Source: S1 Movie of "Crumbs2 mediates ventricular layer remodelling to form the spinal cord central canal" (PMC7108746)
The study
The authors use mouse and chick embryos to ask how the tall lumen of the embryonic spinal cord becomes the small central canal. In mouse, the lumen shortens from its dorsal side between about E14 and E17. Progenitors of the ventricular layer line the lumen; radial glia at the dorsal midline reach from the lumen to the outer surface.

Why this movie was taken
Fixed sections cannot follow individual cells. Wild-type E13 mouse thoracic/lumbar spinal cord was electroporated so that only a few dorsal cells were labelled, cut into 300 µm slices, embedded in collagen and cultured 24 h before imaging. Green is membrane-GFP (cell outlines and processes); red is histone-RFP (nuclei). Single panel, dorsal up; 40x objective, deconvolved. Frame interval and scale are not given; stills in the paper extend to at least 30 h. Many video frames are duplicates. Cells may move in and out of focus.

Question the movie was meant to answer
How do individual labelled cells in the dorsal spinal cord, at and beside the midline, behave over time in shape and position?

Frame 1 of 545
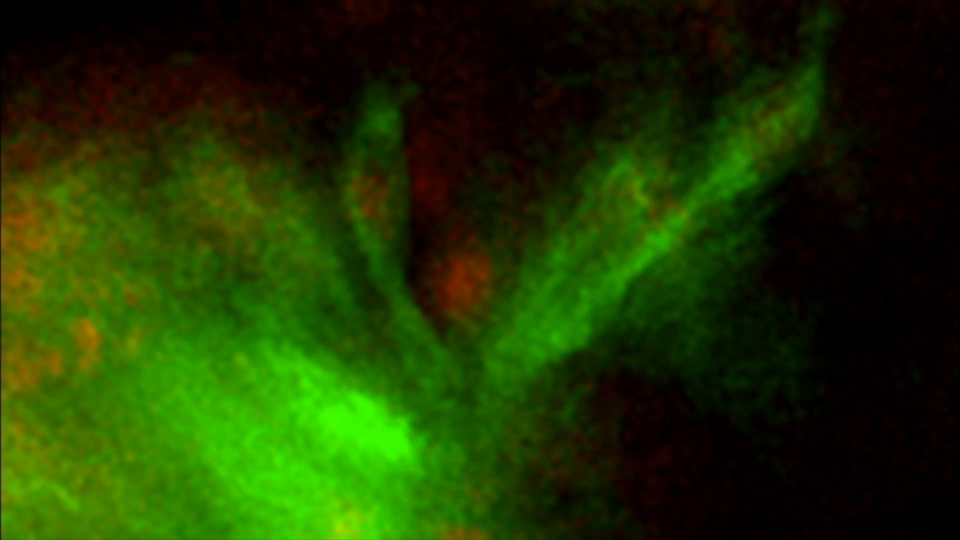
The dorsal ventricular layer is a pseudostratified epithelium. From work on neural tube generally, each progenitor holds an apical endfoot in the junctional belt around the lumen and extends a basal process toward the pial surface, while its nucleus moves between the two with the cell cycle. Dorsal midline radial glia span that whole distance. For the lumen to shorten from its dorsal end, cells there must either give up their apical surface or be rearranged. They could detach, shrink their endfeet, move, die or remodel as a group, and following single cells can help separate these options.

After a day in culture, this E13 slice is probably near the stage when shortening begins. The labelled cells are still elongated and polarised: one slender cell beside the midline carries its histone-RFP nucleus in a dorsal swelling and tapers ventrally, while cells on the opposite side slant dorsolaterally, and both sets converge on one midline point. That convergence probably marks apical attachment near the dorsal lumen tip, though neither lumen nor junctions are labelled. Between them lies a rounded nucleus with little membrane-GFP outline, so its cell's shape is unclear. Densely labelled neighbours on one side merge into a bright mass, where individual cells cannot be resolved. One frame cannot show whether any cell is detaching.

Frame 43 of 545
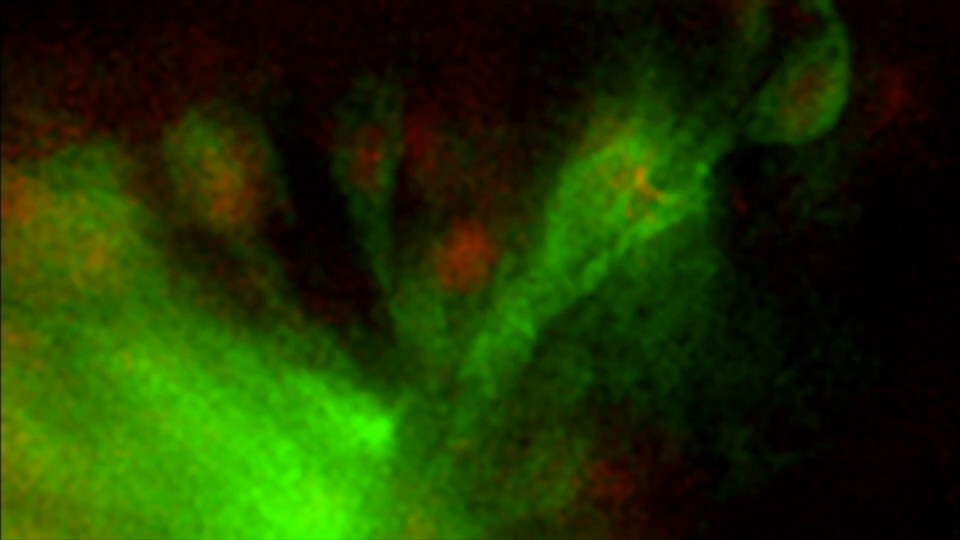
The outermost dorsolateral cell is changing from a slender, attached shape to a compact one, while the cells nearer the midline keep their anchorage. Its soma rounds up around the histone-RFP nucleus and shifts slightly dorsally, as the process linking it ventrally along its neighbour thins until only a faint strand, or none, remains by the end. A dorsal process persists. This could be a differentiating neuron withdrawing its apical process, as newborn neurons do elsewhere in the neural tube, or a progenitor whose process has left focus; its apical endfoot was never resolved.

Its neighbour broadens around its nucleus but still tapers to the midline, so swelling alone does not mean detachment. The slender midline cell dims without clearly retracting, probably partly a focus change. The rounded midline nucleus hardly moves, and faint membrane-GFP now lies ventral to it, perhaps its own process reaching the same convergence point. No midline cell has visibly detached.

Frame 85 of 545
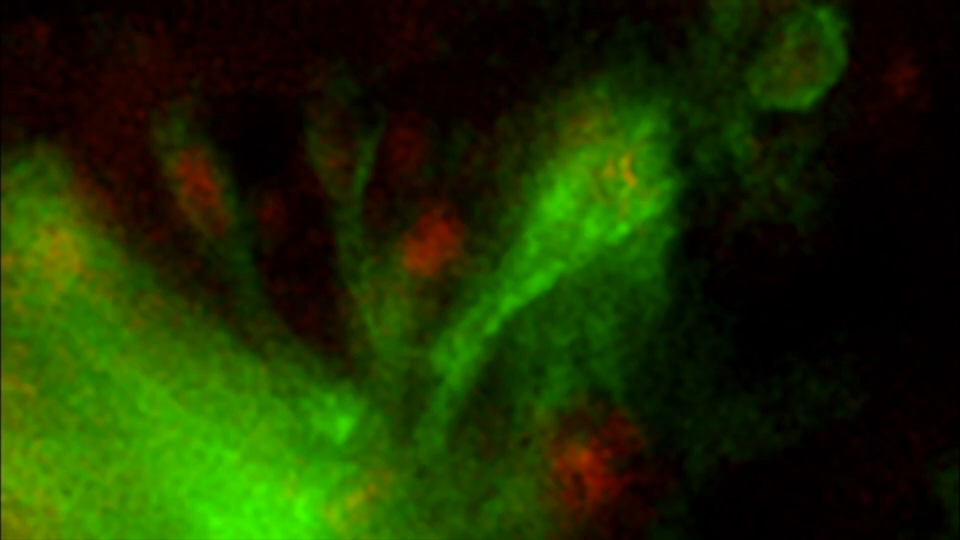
The midline and near-midline cells stay elongated and anchored, while the outermost dorsolateral cell completes its rounding. That cell goes from a teardrop to a nearly spherical membrane-GFP outline around a dim nucleus, its dorsal process is no longer distinct, and it separates a little further from its neighbour. Differentiation with process withdrawal, mitotic rounding and early death all remain possible; I see no condensed chromosomes or fragmentation, and its processes may lie out of focus.

The neighbour loses its lateral bulge and becomes club-shaped, with a narrower ventral process still reaching toward the convergence point. Its earlier broadening was therefore not a first step in detachment. The slender midline cell again shows a clear ventral process and a forked dorsal end, supporting a focus change as the cause of its dimming.

The midline nucleus keeps its place relative to the others, which share a slight drift. A ventrolateral nucleus brightens in place, probably entering focus rather than migrating.

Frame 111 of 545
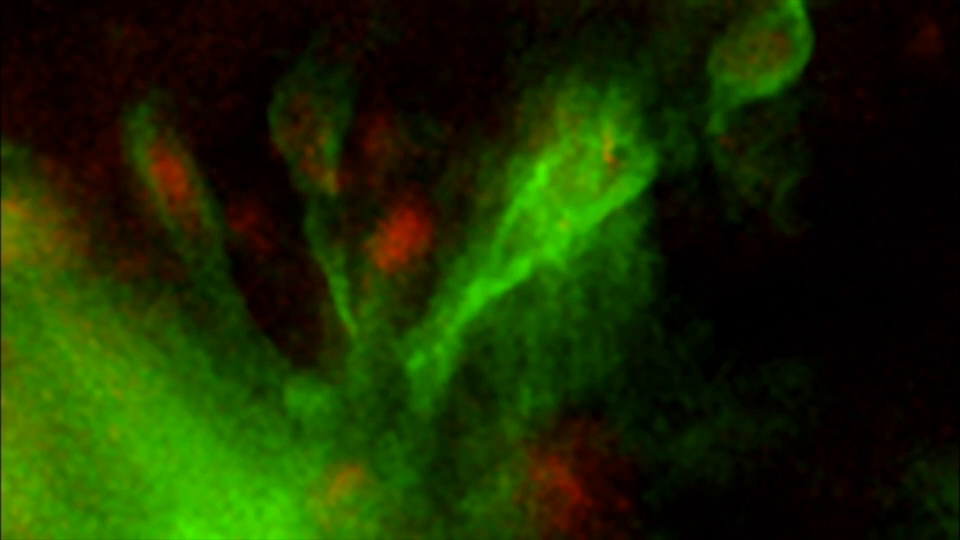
The midline and near-midline cells keep their elongated, polarised form, and the outermost dorsolateral cell regains polarity, so its rounding was not final. Its membrane-GFP outline goes from nearly spherical back to a teardrop, with a short ventral tail and a dorsal process leaving the soma. Because there is still one nucleus and no fragmentation, completed division or death is now unlikely. The cell may be regrowing processes, as a migrating neuron could, or processes that lay out of focus may be visible again. The tail does not reach the midline, so apical reattachment is not shown.

The slender midline cell now shows a dorsal soma enclosing its nucleus and a thin ventral process to the convergence point. The earlier "forked dorsal end" was therefore probably the two sides of this soma, not a branched process.

The club-shaped neighbour's ventral end narrows, then broadens slightly, without withdrawing. The midline nucleus only shares the general drift, so no cell body is visibly being drawn towards or away from the lumen.

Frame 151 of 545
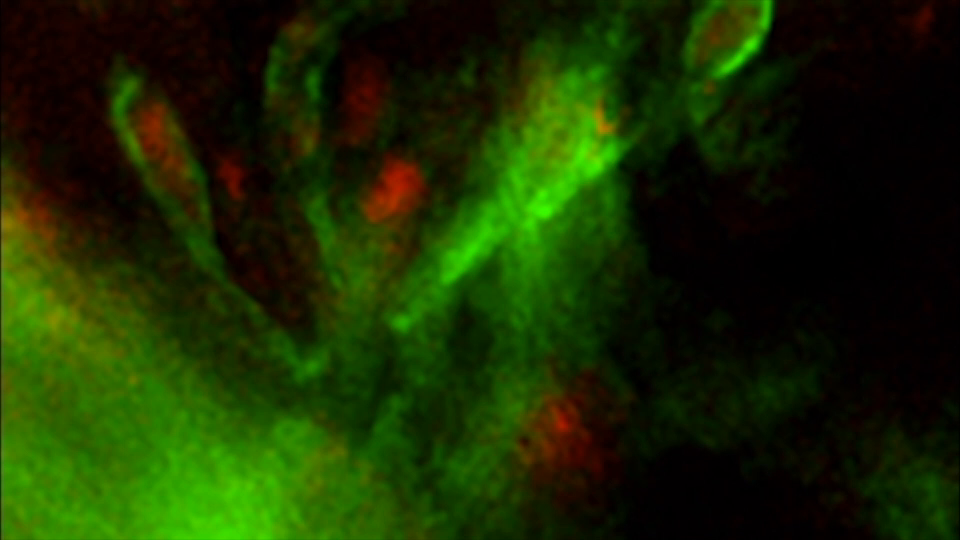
The labelled cells keep their bipolar, epithelial-like form, and the club-shaped cell becomes more slender rather than detaching. Its membrane-GFP outline goes from a broad soma with two distinct sides to a narrower column along one axis, while its ventral end stays near the convergence point and now finishes in a small knob. The knob could be an apical endfoot, but without a junction marker it could equally be a free tip.

In the slender midline cell, histone-RFP changes its arrangement. An oval patch in the soma gives way around frame 124 to a dim upper patch and a compact band at the base of the soma, while the soma outline opens and lengthens dorsally. This could be early chromatin condensation, or a nucleus turning partly out of focus; the process blurs, but retraction is not shown.

On the side of the dense mass, another cell shows a thin ventral process ending in a small swelling near the same point. Soma and foot move slightly apart, so it may be stretching, though sharper focus contributes.

The outermost cell becomes more elongated, further evidence against its rounding being terminal. Midline and ventrolateral nuclei move dorsally together, indicating tissue or slice drift rather than individual nuclear migration.

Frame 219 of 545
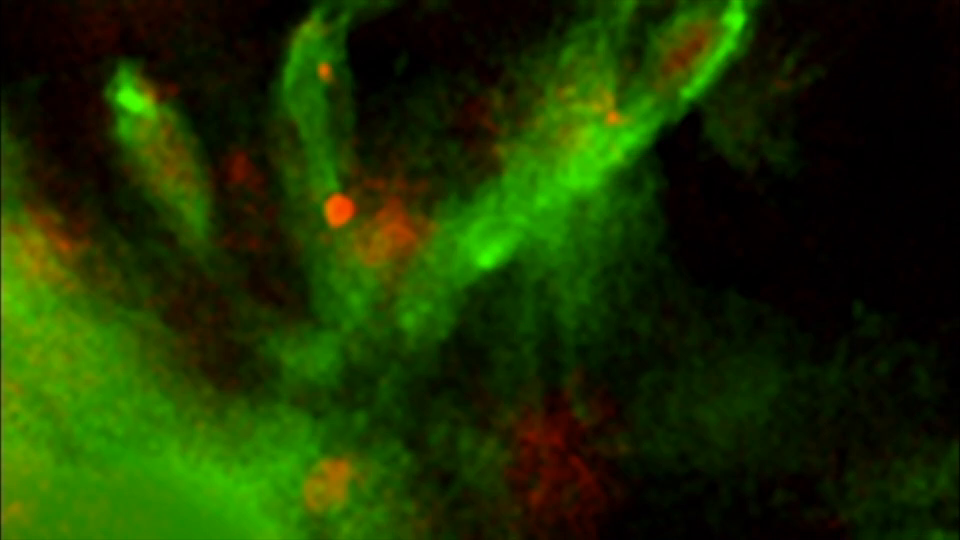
The outermost dorsolateral cell re-establishes a bipolar shape. A thin ventral process first joins its soma to the flank of the club-shaped neighbour, then thickens as the soma lengthens and slides ventrally along it. The earlier apparent withdrawal was therefore not permanent, or part of the process was simply out of focus; whether this cell reaches the lumen remains unresolved.

At the midline, a second, dimmer nucleus that had lain dorsally beside the slender cell drops quickly towards the rounded midline nucleus (frames 166 to 172) and overlaps it, so the two can no longer be separated. The combined signal stays broad, then its bright part jumps ventrally by more than one nuclear diameter after frame 214. Apical interkinetic movement would fit such fast steps, but one nucleus leaving the plane while another enters it would look similar.

In the slender cell, the histone-RFP band becomes compact bodies, and from frame 211 a bright sphere abuts its ventral process. Pyknotic fragmentation or engulfed debris is possible; because the soma persists, I would not call death.

In the club-shaped cell, membrane-GFP gathers into a swelling above the ventral end, while the small knob beyond it stays put until it blurs, which is not yet withdrawal.

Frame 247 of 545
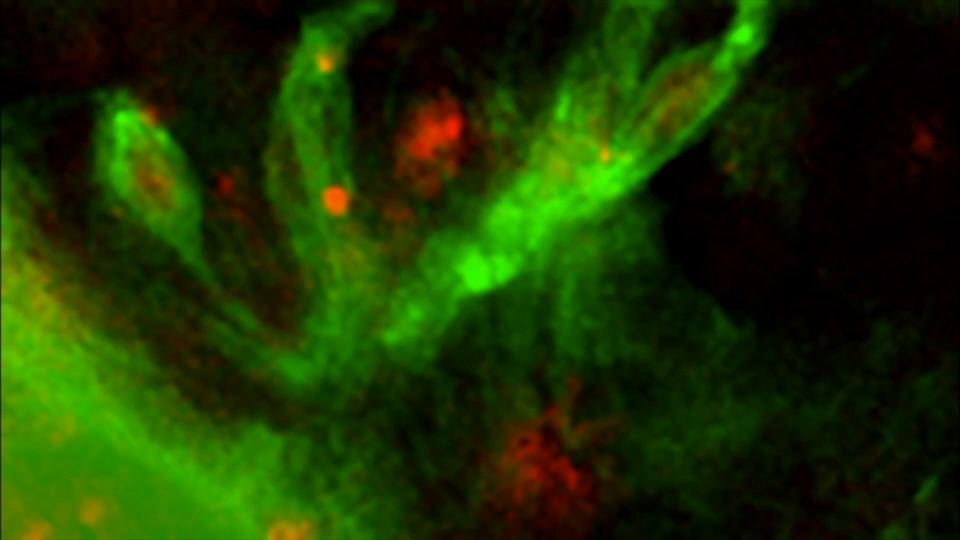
The rounded midline nucleus now moves dorsally, away from the convergence point, in two quick steps separated by a near-pause, passing the compact bodies in the slender cell, which barely move. It covers about two nuclear diameters. The outermost dorsolateral nucleus meanwhile slides steadily ventrally, so slice drift cannot explain both. Basalward interkinetic migration or translocation of the cell body could underlie the midline movement. A dim histone-RFP body stays behind ventrally as the bright nucleus rises, which suggests that two overlapping nuclei are separating and that part of the last step may be a change in which one is in focus.

The cell beside the dense mass shows its nucleus in a teardrop soma, with a thin ventral process now traceable to the convergence point. The club-shaped neighbour's swelling brightens and shifts slightly ventrally, while the stretch beyond it persists, weakening early process withdrawal.

The slender cell keeps both processes, and its two compact bodies neither multiply nor disperse, which argues against rapid fragmentation. They could still be condensed chromatin or engulfed debris, as no ordinary nucleus is clear there. The ventrolateral histone-RFP body now has a ramified edge, unlike a smooth nucleus; it may be a branched cell carrying the label.

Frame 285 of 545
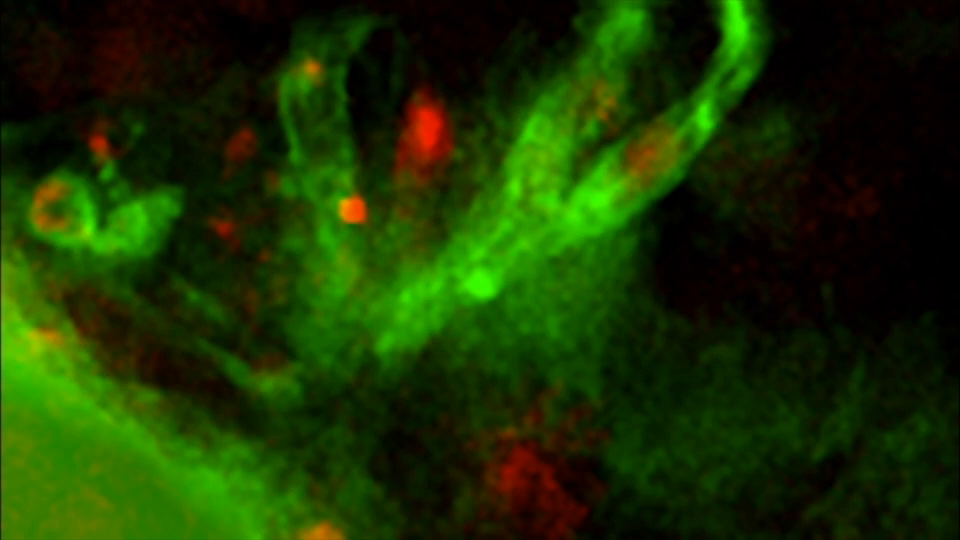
The cell beside the dense mass abruptly loses its bipolar shape, the clearest single-cell transition so far. Its nucleus first stays in a teardrop soma while the link to the convergence point becomes patchy, though a ventral tail remains. The soma then quickly rounds, drops slightly ventrally and loses its tail, and ends as two membrane-GFP lobes, leaving strands near the old attachment site. Only the lateral lobe holds clear histone-RFP, in a ring, so division is unproven; the other lobe could be a large bleb or a retracted process. Apical detachment or early death also fits.

In the same few images the slender cell becomes unstable: membrane-GFP bulges from its flank, bright lobes form beside the lower compact body, and a small bleb appears at its side and is soon lost. It keeps its soma and both compact bodies, so this is local blebbing or membrane remodelling, not collapse.

The outermost dorsolateral nucleus pauses, then resumes its ventral slide as its soma trails a long dorsal process, consistent with apical nuclear translocation. The midline nucleus stops its dorsal run and becomes elongated along the dorsoventral axis. The club-shaped cell's swelling tightens into a bright spot without breaking the stretch beyond it.

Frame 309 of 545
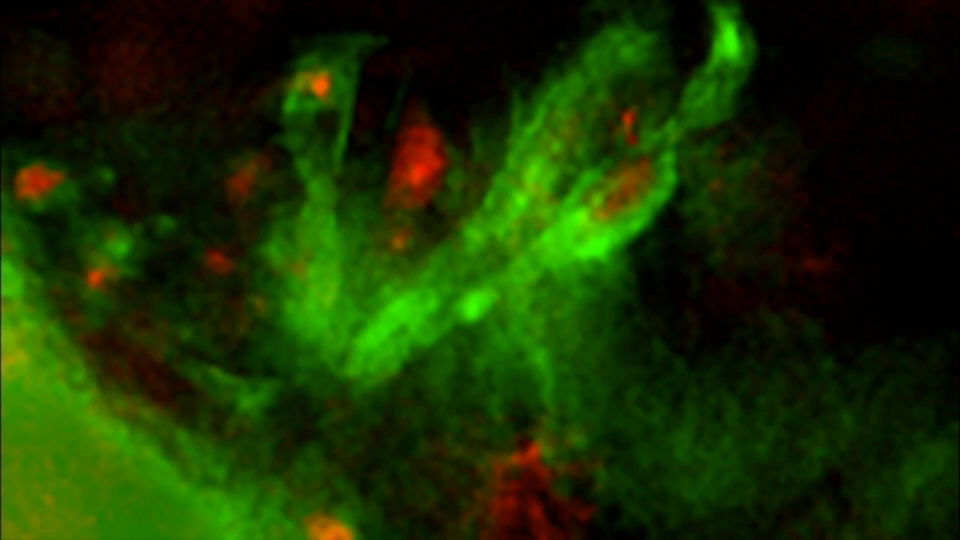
The cell beside the dense mass comes apart. Its two lobes first stretch into a chain, then quickly separate into a compact histone-RFP body dorsolaterally and a rounded membrane-GFP body with only a speck of histone-RFP, which then dims into small pieces. Such unequal chromatin and shrinking membrane favour apoptotic fragmentation over division, although a daughter leaving focus could look similar. Its old strands fade near the convergence point.

The outermost dorsolateral cell continues nuclear translocation: the nucleus slides ventrally into a more compact soma, and the trailing dorsal process abruptly narrows to a neck below a persistent swelling, perhaps as cytoplasm follows the nucleus. The bright membrane spot now lines up with this cell's ventral process, so it may not belong to the club-shaped neighbour, whose foot stays broad and in place.

The slender cell narrows to a waist below its dorsal soma. Its lower compact body is drawn out into the process, slides ventrally within it and fades, so this was probably debris or condensed chromatin being carried down the cell rather than a stable nucleus. The upper body stays in the soma. The midline nucleus eases back ventrally, partly with shared drift.

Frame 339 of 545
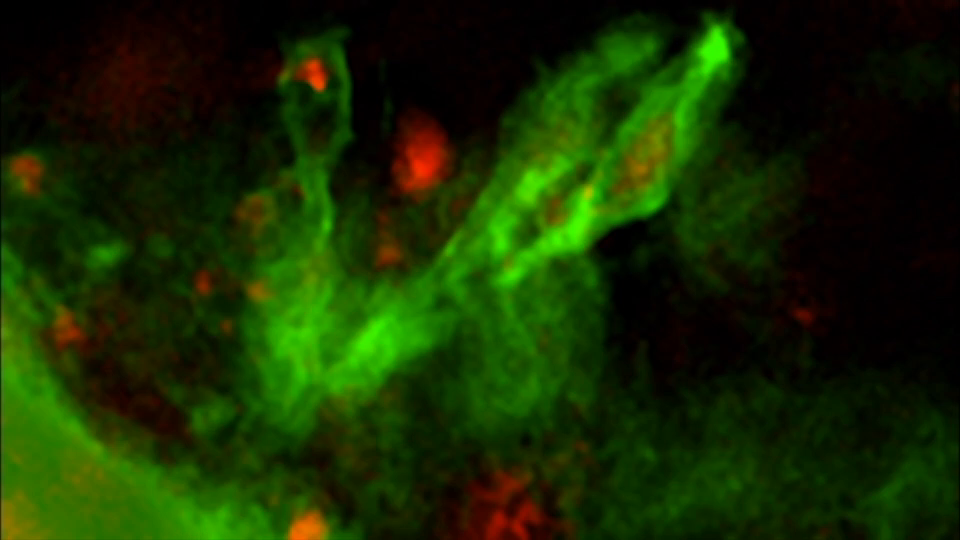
The outermost dorsolateral cell appears to give up its ventral process, the best candidate so far for apical withdrawal. Its bright membrane-GFP spot at first holds position while the nucleus edges ventrally. The spot then merges with the process, which quickly shortens to a blunt, bright stump beside the club-shaped cell and changes little after that. Meanwhile the nucleus reverses and moves dorsally, and the narrow neck fills out until soma and dorsal process form one spindle. Detachment with recoil toward the basal side, as in delamination, would explain this sequence. Because its apical contact was never resolved and hazy membrane-GFP spreads just below, the process may instead have tilted out of focus. The ventral nuclear slide I called translocation was therefore not sustained.

The club-shaped cell keeps its foot at the convergence point, so loss is not collective. A dim nucleus appears near its flank, probably entering focus. The slender cell's soma and process narrow but stay connected, and the midline nucleus barely moves.

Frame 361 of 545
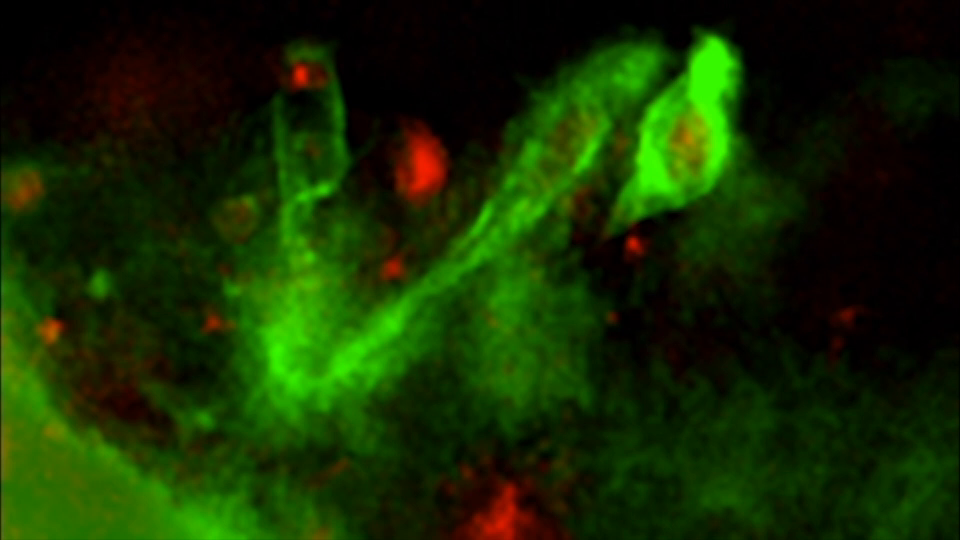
The outermost dorsolateral cell finishes pulling in its ventral process, strengthening the case for withdrawal over a tilt out of focus. The blunt stump retracts first and quickly, opening a gap from the club-shaped cell. The soma then rounds more slowly around its nucleus, leaving a short pointed tail, while membrane-GFP builds into a bulb in the dorsal process. Lost ventral attachment with cell contents moving basally would fit, as in delamination, but apical release itself remains unseen.

The dim nucleus in that gap becomes irregular, then a bright streak, and ends as a small compact body farther lateral. I earlier read it as entering focus; nuclear breakdown or debris now seems likelier.

The club-shaped cell slims around a clearer nucleus and keeps its foot at the convergence point. The slender cell's soma widens ventrally, and a membrane fold or partition forms abruptly above its process. Local swelling or a vacuole could explain this; division is not shown. The midline nucleus barely moves.

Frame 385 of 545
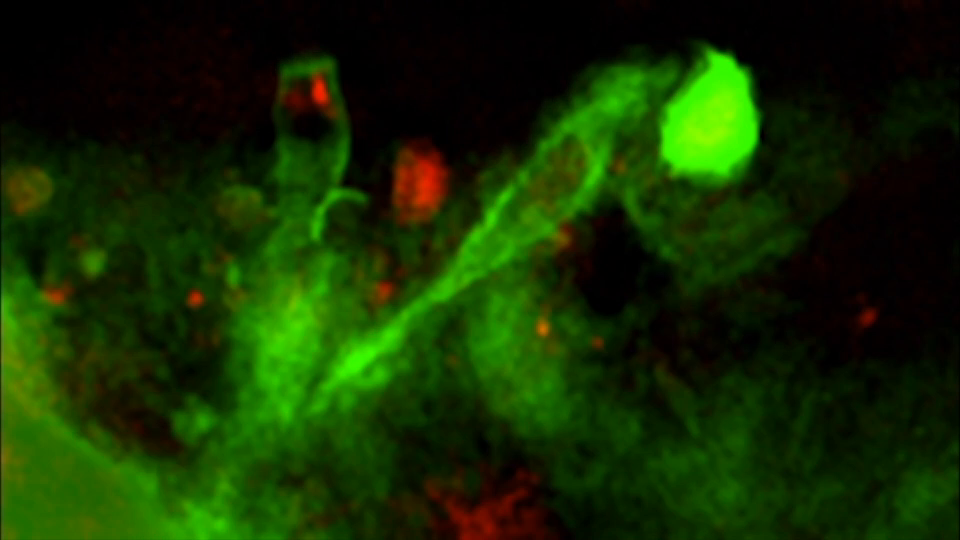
The outermost dorsolateral cell completes its compaction, losing its last ventral tail early and then drawing the dorsal bulb into the soma more slowly, until only a short dorsal peak remains. Its membrane-GFP becomes so intense that the histone-RFP nucleus is barely distinguishable within it. A detached cell pulling its contents basally would fit, but mitotic rounding or early death would also produce a compact, bright cell; I see neither two daughters nor fragments. Because this cell rounded and recovered before, its shape alone does not settle its fate.

Soon after that process is gone, membrane-GFP begins to fill the dark space ventral to the convergence point, below the hazy midline process, which had ended level with the club-shaped cell's foot. The midline process may be lengthening ventrally. In mouse, roof-plate-derived radial glia are known to stretch their apical processes while keeping contact with the shrinking lumen (PMC8395932). Labelled processes entering the plane could look the same.

The club-shaped cell narrows along its length while its foot stays close to the convergence point. The histone-RFP streak at its flank fades to small remnants beside an unlabelled gap, which supports debris or a dying nucleus. In the slender cell, the membrane fold softens, then gives way to a hook beside the soma, which argues against a division septum. The midline nucleus drifts slightly ventrally with this cell.

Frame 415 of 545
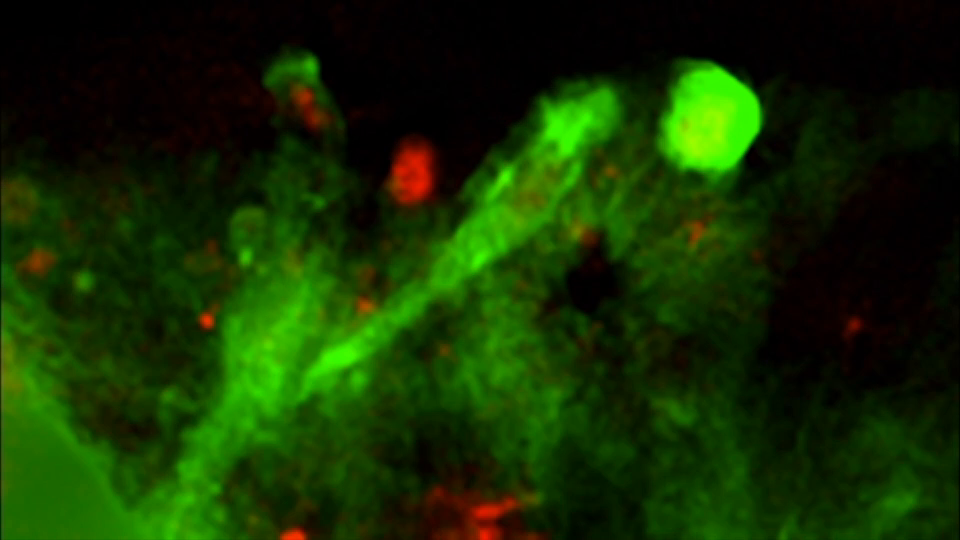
The midline process now reaches well ventral of the club-shaped cell's foot. The gap below the convergence point fills with membrane-GFP until one continuous strand joins the process to the edge of the dense mass, where both feet had ended at the same level before. Ventral growth of a midline radial glial foot would fit, as if following the lumen tip; the lumen is unlabelled, and neighbouring processes coming into focus or joining the bundle remain possible.

The club-shaped cell meanwhile shortens slightly from its basal side. Its dorsal tip, which curved toward the outermost cell, first draws back to a narrow point, then more abruptly becomes a blunt end rich in membrane-GFP. The soma fills out below the nucleus, which shifts slightly ventrally as the midline nucleus edges dorsally, so drift alone does not explain it. Loss of basal anchorage would fit, though the dorsal process may have left focus.

The outermost cell loses its last dorsal peak and stays a bright sphere without dividing or fragmenting, which makes ordinary mitotic rounding less likely; detachment and early death both remain open. The slender cell's outline fades ventrally to a dorsal cap around irregular histone-RFP, suggesting collapse or focus loss. Beside the club-shaped cell, the unlabelled gap narrows as a small histone-RFP body travels dorsolaterally about three nuclear diameters in six successive images, perhaps inside a moving, unlabelled phagocyte.

